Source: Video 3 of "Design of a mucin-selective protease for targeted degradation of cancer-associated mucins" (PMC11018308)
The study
The authors work with StcE, a bacterial protease that cuts mucins (densely O-glycosylated proteins), and engineer a version fused to a nanobody to direct it to chosen cancer cells. They test what mucin removal does in cultured cells and in mice.

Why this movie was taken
It appears to belong to a set of time-lapse films of human MCF10A mammary epithelial cells carrying a doxycycline-inducible MUC1 ectodomain (cytoplasmic tail removed), freshly seeded on standard tissue culture plates in complete medium with 200 ng/ml doxycycline, with or without 1 nM StcE. The paper's text cites only Videos 1 and 2, and this file has no descriptive caption, so it is unsure whether these cells received StcE, or whether this is another control. Label-free greyscale images, single panel, no fluorescent marker; taken in an IncuCyte at 37 °C and 5% CO2 every 30 min for 18 h. Printed clock 0 h to 18 h; scale bar 400 µm; printed field 1.75 x 1.29 mm.

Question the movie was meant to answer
How do the attachment, shape and number of these cells change, if at all, during 18 h on a standard culture surface?

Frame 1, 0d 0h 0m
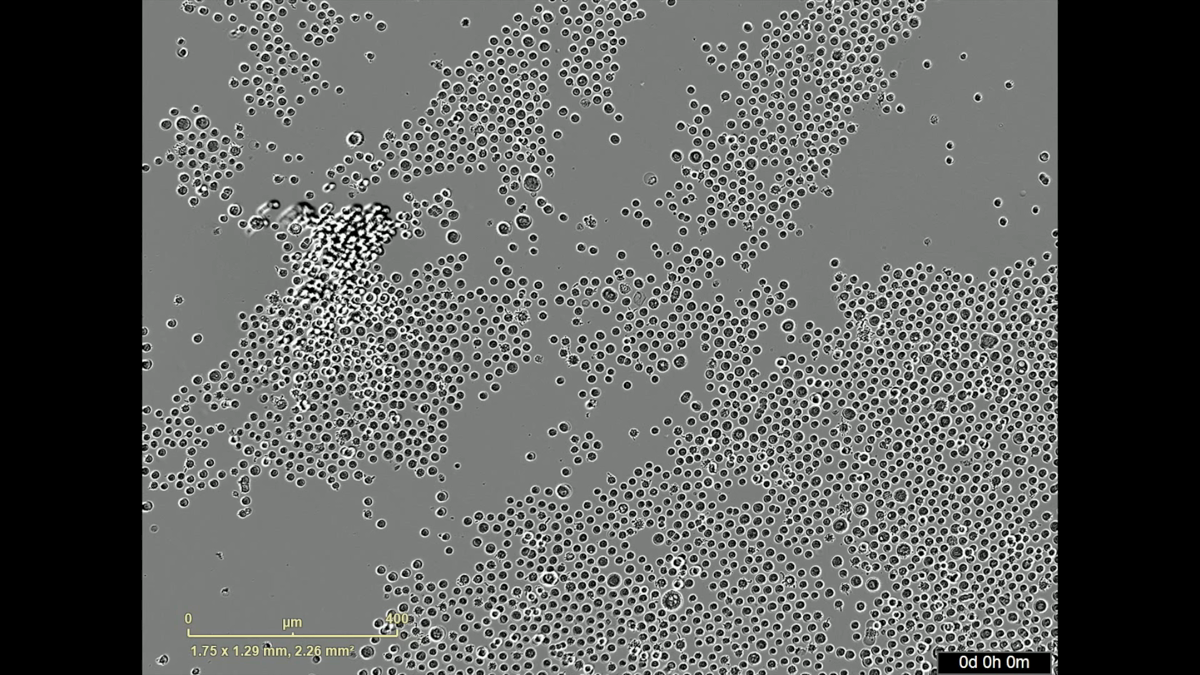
These MCF10A mammary epithelial cells normally live attached. Integrins grip matrix proteins adsorbed to the plastic, actin-driven protrusions flatten the cell, and cadherin junctions join neighbours into islands. Here doxycycline drives expression of a MUC1 ectodomain without its cytoplasmic tail, so any effect should come mainly from its bulk rather than tail signalling. In other work, a dense coat of this long, stiff, heavily glycosylated mucin holds the membrane off the surface, hinders integrin binding and can leave cells rounded or floating. StcE, by cutting the mucin, should lift that barrier, but whether these cells received it is unknown.

At the start, the cells have sunk onto the plastic but not spread: nearly all are round, about 15–20 µm across, with no visible lamellipodia. They lie in loose rafts, many as evenly spaced single cells without evident junctions. That spacing would fit repulsive mucin coats, though freshly dissociated cells could look similar, and the phase halo exaggerates the gaps. In one heap, cells are piled above the focal plane, so not all have reached the plastic. A few ragged, granular cells are probably damaged or dying. Roundness this early cannot separate blocked adhesion from adhesion not yet begun; the coming hours should.

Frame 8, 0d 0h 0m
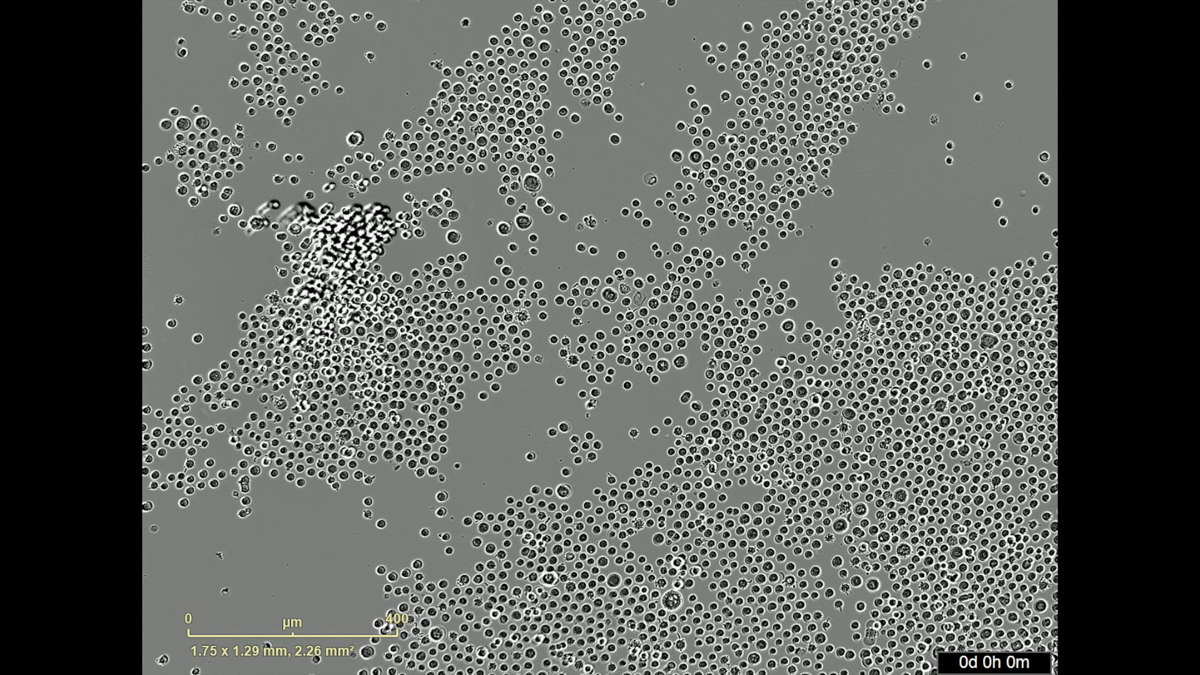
The cells have not visibly changed, and none of their biology has had time to act: the clock still reads 0 h, and every cell, including the heaped ones and the ragged, granular ones, keeps the same place and outline. This appears to be the first time point held on screen, so the stillness says nothing about whether the cells are already anchored or whether their mucin coat is blocking adhesion.

The round, unspread cells therefore remain the starting state. In other adherent epithelial cultures, spreading on treated plastic usually becomes visible within the first few hours, so the next real time points should be informative. Flattening with lamellipodia would mean integrins are reaching the surface, whereas cells that stay round and drift or gather into clumps would point to weak anchorage.

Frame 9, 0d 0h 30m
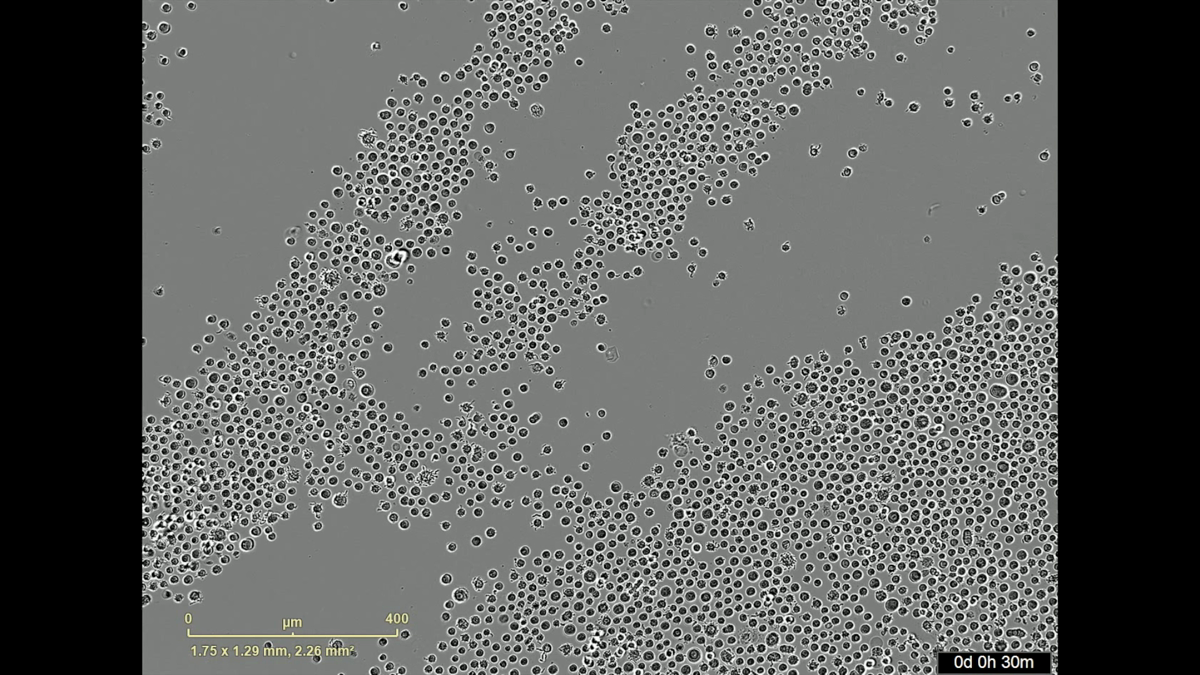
Most of these cells are not yet anchored: within 30 min whole rafts have shifted and reshaped, and the tall heap is gone from its place, either dispersed or carried away. A few granular bodies stuck to the plastic have kept their places, so the field held still and the cells really moved. MCF10A cells typically crawl only tens of micrometres in that time, and these show no lamellipodia, so medium currents probably carried them passively; they rest on the plastic without firm grip. This fits a mucin barrier, but also adhesion that has simply not matured.

More cells now have ragged rims with short, finger-like projections, while most stay round and still spaced apart. I called such cells probably dying; apoptotic blebbing remains possible, but in other work bulky mucin ectodomains at high density push the membrane outward into protrusions even without their intracellular domain (PMC9163104), so mucin-driven protrusion is a real alternative. Neither reading shows whether StcE is present.

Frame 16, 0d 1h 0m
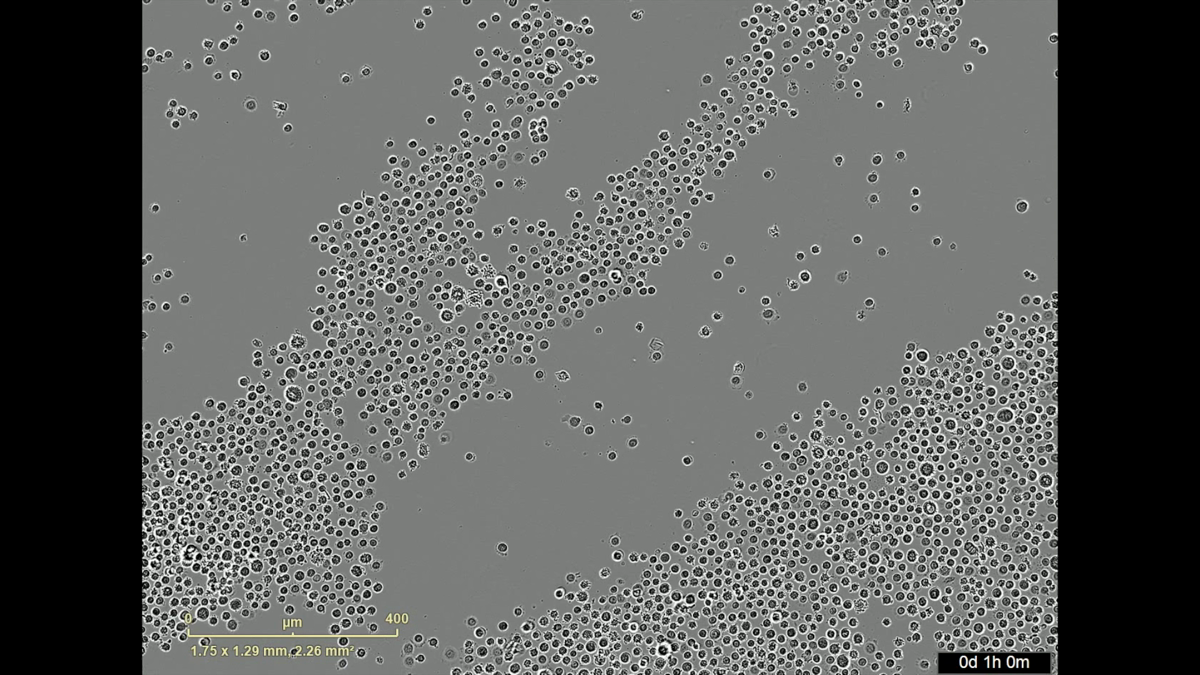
The rafts still have no firm hold an hour in, but some isolated cells now do. The whole field has slipped by about 50 µm, which explains part of the displacement. Beyond that, the rafts have been rearranged again: the two upper strips have partly merged, the bridge of cells that linked the left raft to the large lower sheet has gone, and that sheet's edge has moved back. Cells inside the rafts hold their places no better than chance, which again points to passive transport by medium flow. About a third of the isolated cells and granular bodies, by contrast, have stayed put relative to fixed marks on the plastic, so a first integrin grip has probably begun there. The rafts regroup without compacting, and most cells keep small gaps, so strong cadherin junctions have probably not formed.

Nearly all cells remain round, and many rims are rough or bear short projections, still compatible with mucin-driven membrane bending or blebbing. A few pale, low-contrast discs now lie among the rafts. They could be the first cells to flatten evenly as integrins engage, or leaky dying cells, or cells out of focus; staying in place while neighbours drift would favour attachment. One hour is still too early to call adhesion blocked.

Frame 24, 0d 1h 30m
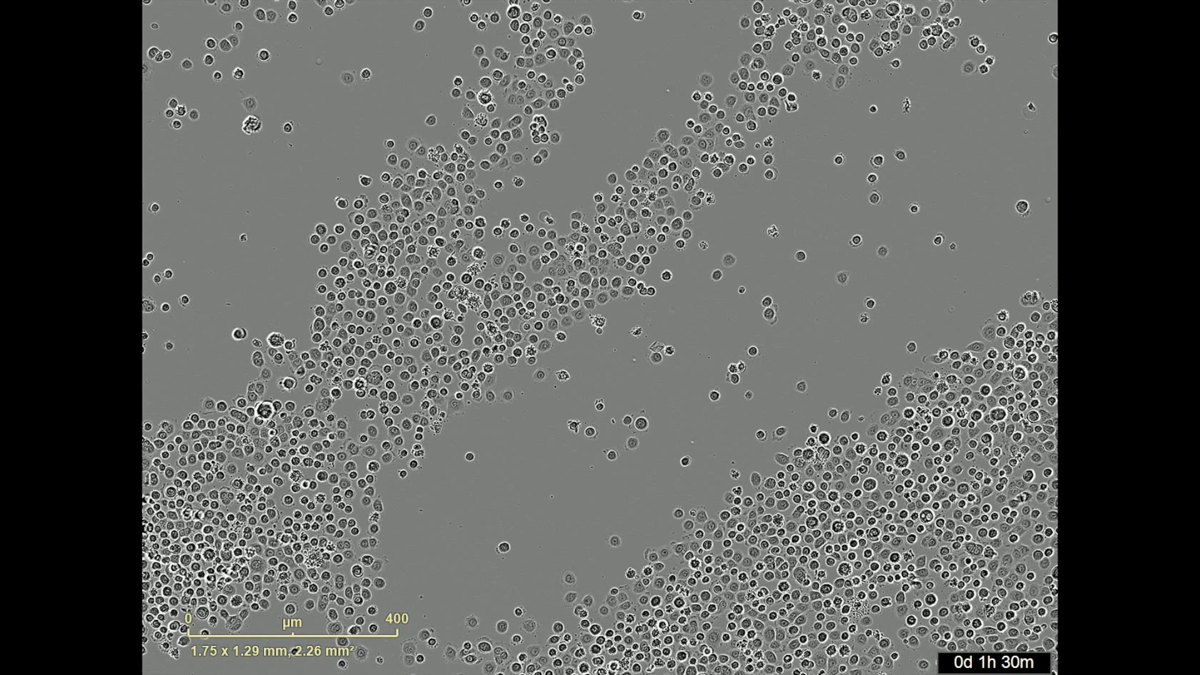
The cells are now gripping the plastic widely and beginning to spread. The rafts, still drifting in the previous half hour, have largely kept their outlines, and most isolated cells sit where they were. Within the rafts, and clearly along the edge of the large lower sheet, many cells have become wider, paler and flatter, some oval or pointed. Phase contrast falls as a cell thins, and sharp round neighbours argue against defocus. Integrins are probably binding adsorbed matrix while actin pushes the margins outward.

The pale discs at 1 h, which I left open, were therefore probably early spreaders, at least in part. Most cells remain round, and some bright, ragged cells and clumps have still moved, so anchorage is uneven. That could reflect differing mucin levels, cell health or contact with the plastic. Adhesion is clearly not blocked in every cell, but StcE cutting, low MUC1 expression and ordinary spreading despite the mucin all remain possible.

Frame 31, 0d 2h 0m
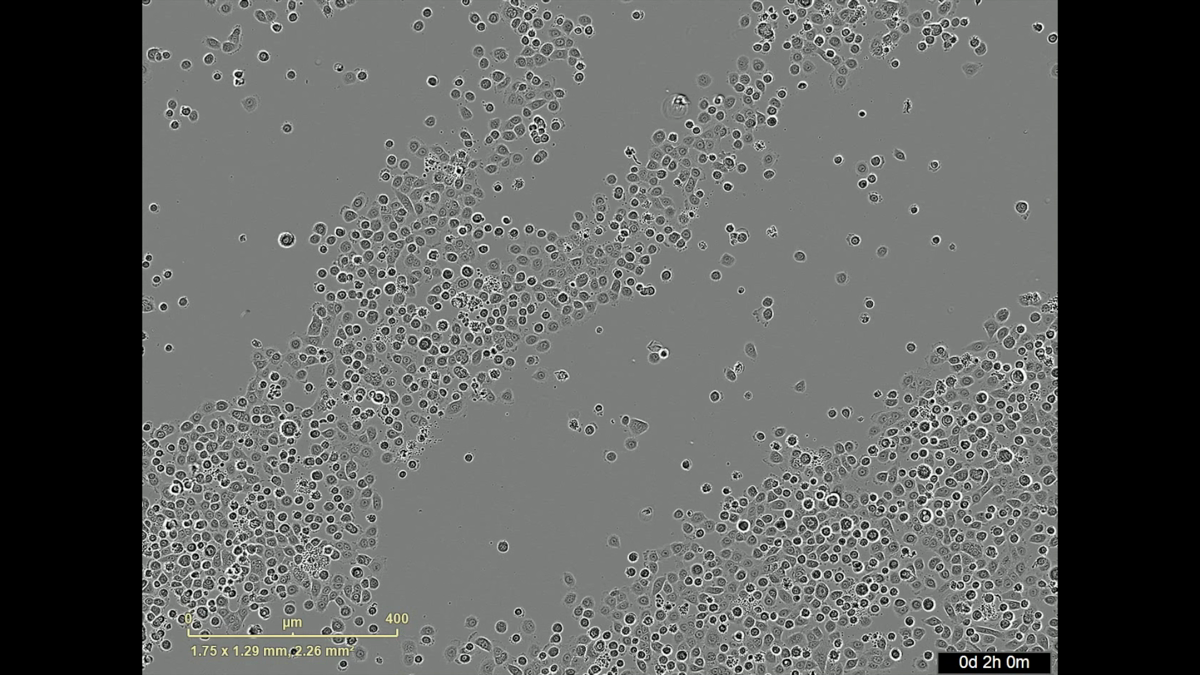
Spreading has accelerated, and the attached cells are now taking on shape and polarity. In the rafts and the large lower sheet, many cells that were round are now flat, angular or spindle-shaped with visible nuclei. Several isolated cells have become triangular or teardrop-shaped, so contact with neighbours is not required. Their adhesions are probably strong enough for actomyosin to pull against while Rac-driven actin extends one side. Flattened neighbours now touch in places, allowing cadherin junctions to begin, though none can be seen.

Anchorage remains uneven: many bright round cells sit among the spread ones. Some round cells at the sheet's edge have shifted or gone while flat ones stay, and an isolated clump has left the upper left raft's surroundings.

Ragged cells now have clusters of separate granules around them, which favours blebbing or fragmentation, probably death, over mucin-driven tubules for those cells. Any mucin barrier is clearly surmountable here, but StcE treatment remains undetermined.

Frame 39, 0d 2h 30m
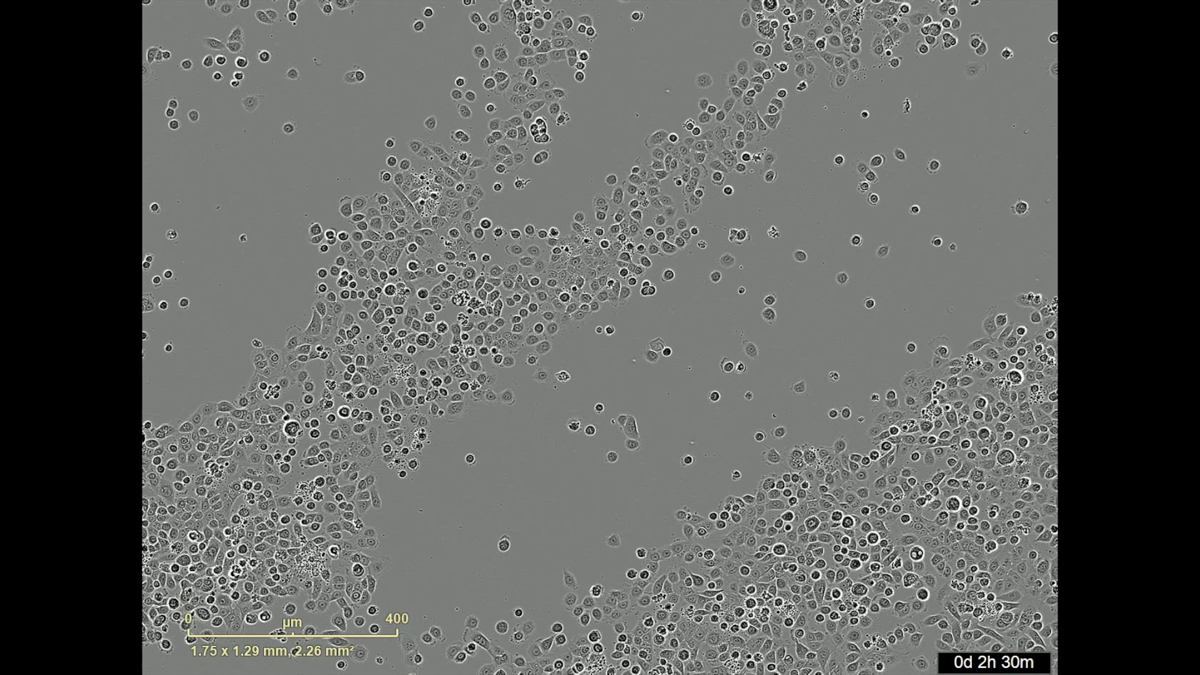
Spreading is now becoming the majority behaviour inside the rafts, where many more cells have gone from round to flat and angular, some drawn into spindles. Along the left raft's margin, a flattened cell has extended into a pointed shape. Actin polymerization is probably still pushing edges outward as new integrin adhesions form, and actomyosin tension then draws the cell into corners. Broadened neighbours now meet along more of their edges, which gives cadherins a chance to engage, though junctions cannot be confirmed.

Many isolated cells are still round yet sit where they were 30 min ago, so roundness no longer means unattached: weak anchorage seems to precede spreading. Loose cells remain, since the large round cell beside the left raft has gone from its place. Why isolated cells lag is unclear; neighbour contact or secreted matrix may help those in rafts.

Clusters of granular fragments persist and some have shifted, consistent with loosely held dying cells. The overall trend is toward normal attachment, with or without StcE.

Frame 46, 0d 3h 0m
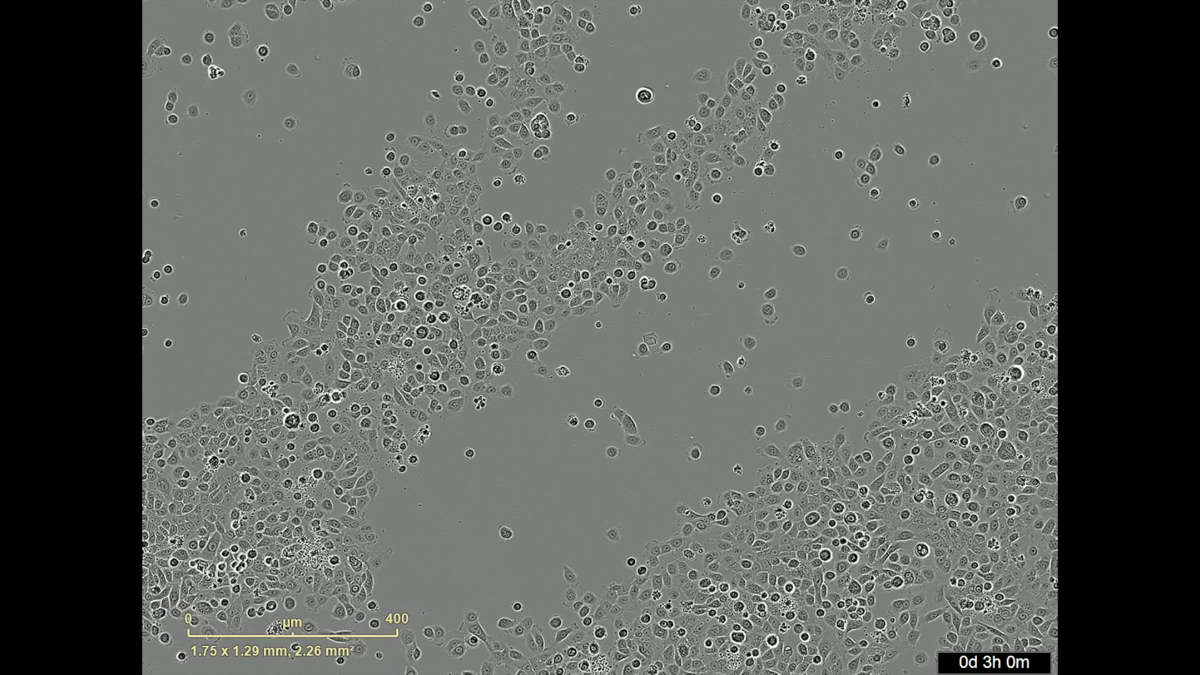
The cells are moving from spreading to exploring the surface, with protrusion now directed outward at the raft margins. At the left raft's edge, the pointed cell region has opened into a broad, thin, irregular sheet over bare plastic, the clearest lamellipodium so far. Branched actin, probably Arp2/3-driven, would push such a front, helped by the lack of neighbours to inhibit protrusion on that side. In the open area, a cell that touches a smaller neighbour at each end has lengthened and narrowed, so these isolated cells are spreading as a short chain in contact.

Inside the rafts, flat polygonal cells have replaced many round ones and their margins meet more often. The rafts keep their outlines, so most round cells probably flattened rather than washed away.

Many isolated cells remain round but in place, while a large bright round cell has appeared in formerly empty space, showing that some cells still drift. Granular debris persists. Attachment looks broadly competent; StcE status remains undetermined.

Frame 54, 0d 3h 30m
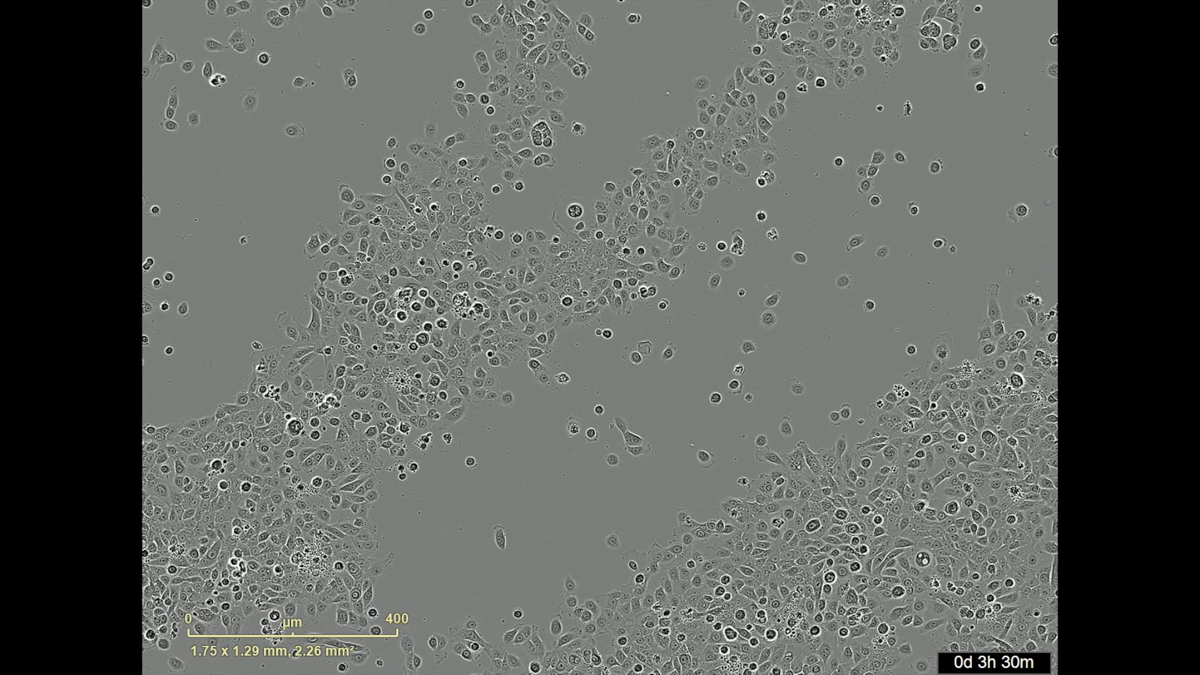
Isolated cells are now catching up with the rafts, so neighbour contact may speed spreading but is not required. In the open area, a cell that was nearly round has become a slim spindle within 30 min. In the short chain there, the middle cell has become broad; what looks like its thin tail is a smaller neighbour, stretched out but still touching it, so contact is being kept while each cell changes shape.

In the large lower sheet, more round cells have flattened into polygons and spindles, and longer margins meet. At its free edge, one cell has stretched into a tall projection over bare plastic, probably by actin-driven protrusion.

A granular chain at that edge has broken up or moved. The large loose cell is gone from its place, and a similar one with several bright inclusions now sits at the central raft's edge. If it is the same cell, it drifted and then took hold, since a thin skirt, probably lamella, already surrounds its round body. Bright round cells remain clustered on the left raft, perhaps sitting on neighbours rather than plastic. StcE status remains undetermined.

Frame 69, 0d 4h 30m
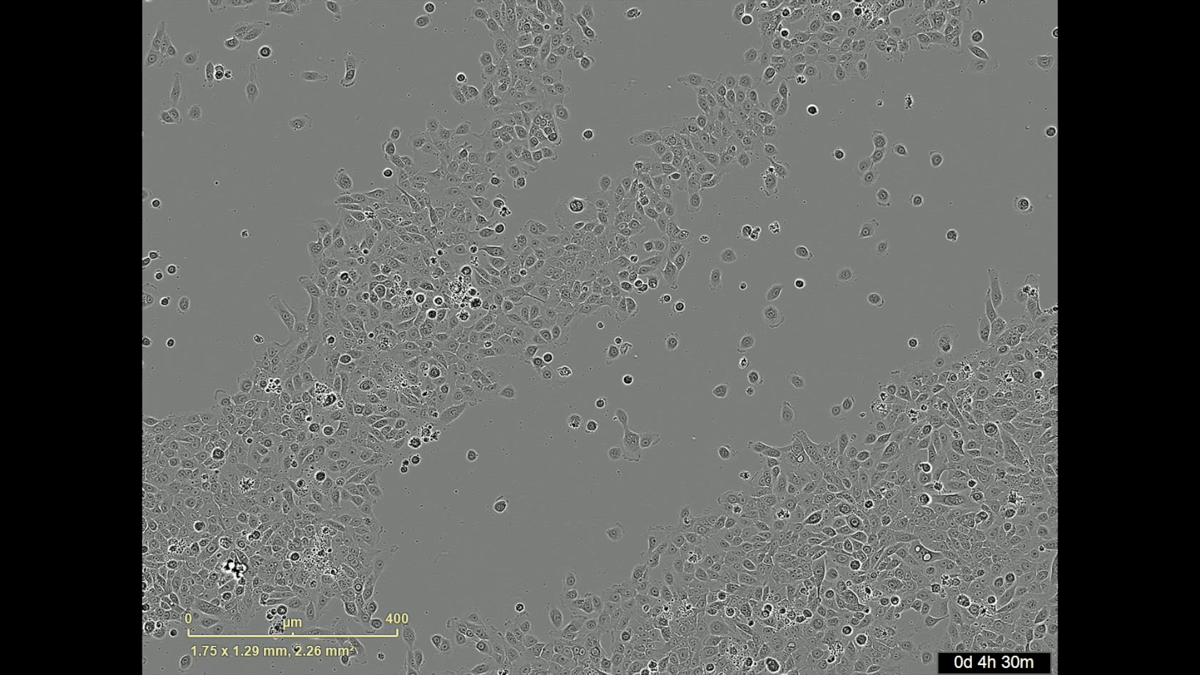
The rafts are maturing from crowds of spreading cells into nearly continuous epithelial sheets. Bright round cells have become much scarcer in both large rafts, and flat polygons now meet along most of their margins. The compact clump in the upper arm loosened by 4 h and was gone by 4 h 30 min, with mostly flat cells in its place, so it probably spread by exchanging cell–cell adhesion for grip on plastic. Cadherin junctions probably now link many neighbours, though phase contrast cannot show them.

At the left raft's free edge, two large cells have lengthened outward behind thin fronts, consistent with actin-driven protrusion into empty space. In the open area, the broad middle cell of the chain has pushed out a wide lamella while still touching its smaller neighbours, so exploration and cell contact go together.

Cell shape is reversible: by 4 h the slim spindle there had shortened into a compact, round cell. It then moved about 20 µm by 4 h 30 min with a small crescent of lamella on its leading side, so it is probably crawling rather than detaching. Preparation for mitosis is another possible reason for rounding and cannot be judged yet. Granular clusters persist, so some death continues alongside broadly successful attachment.

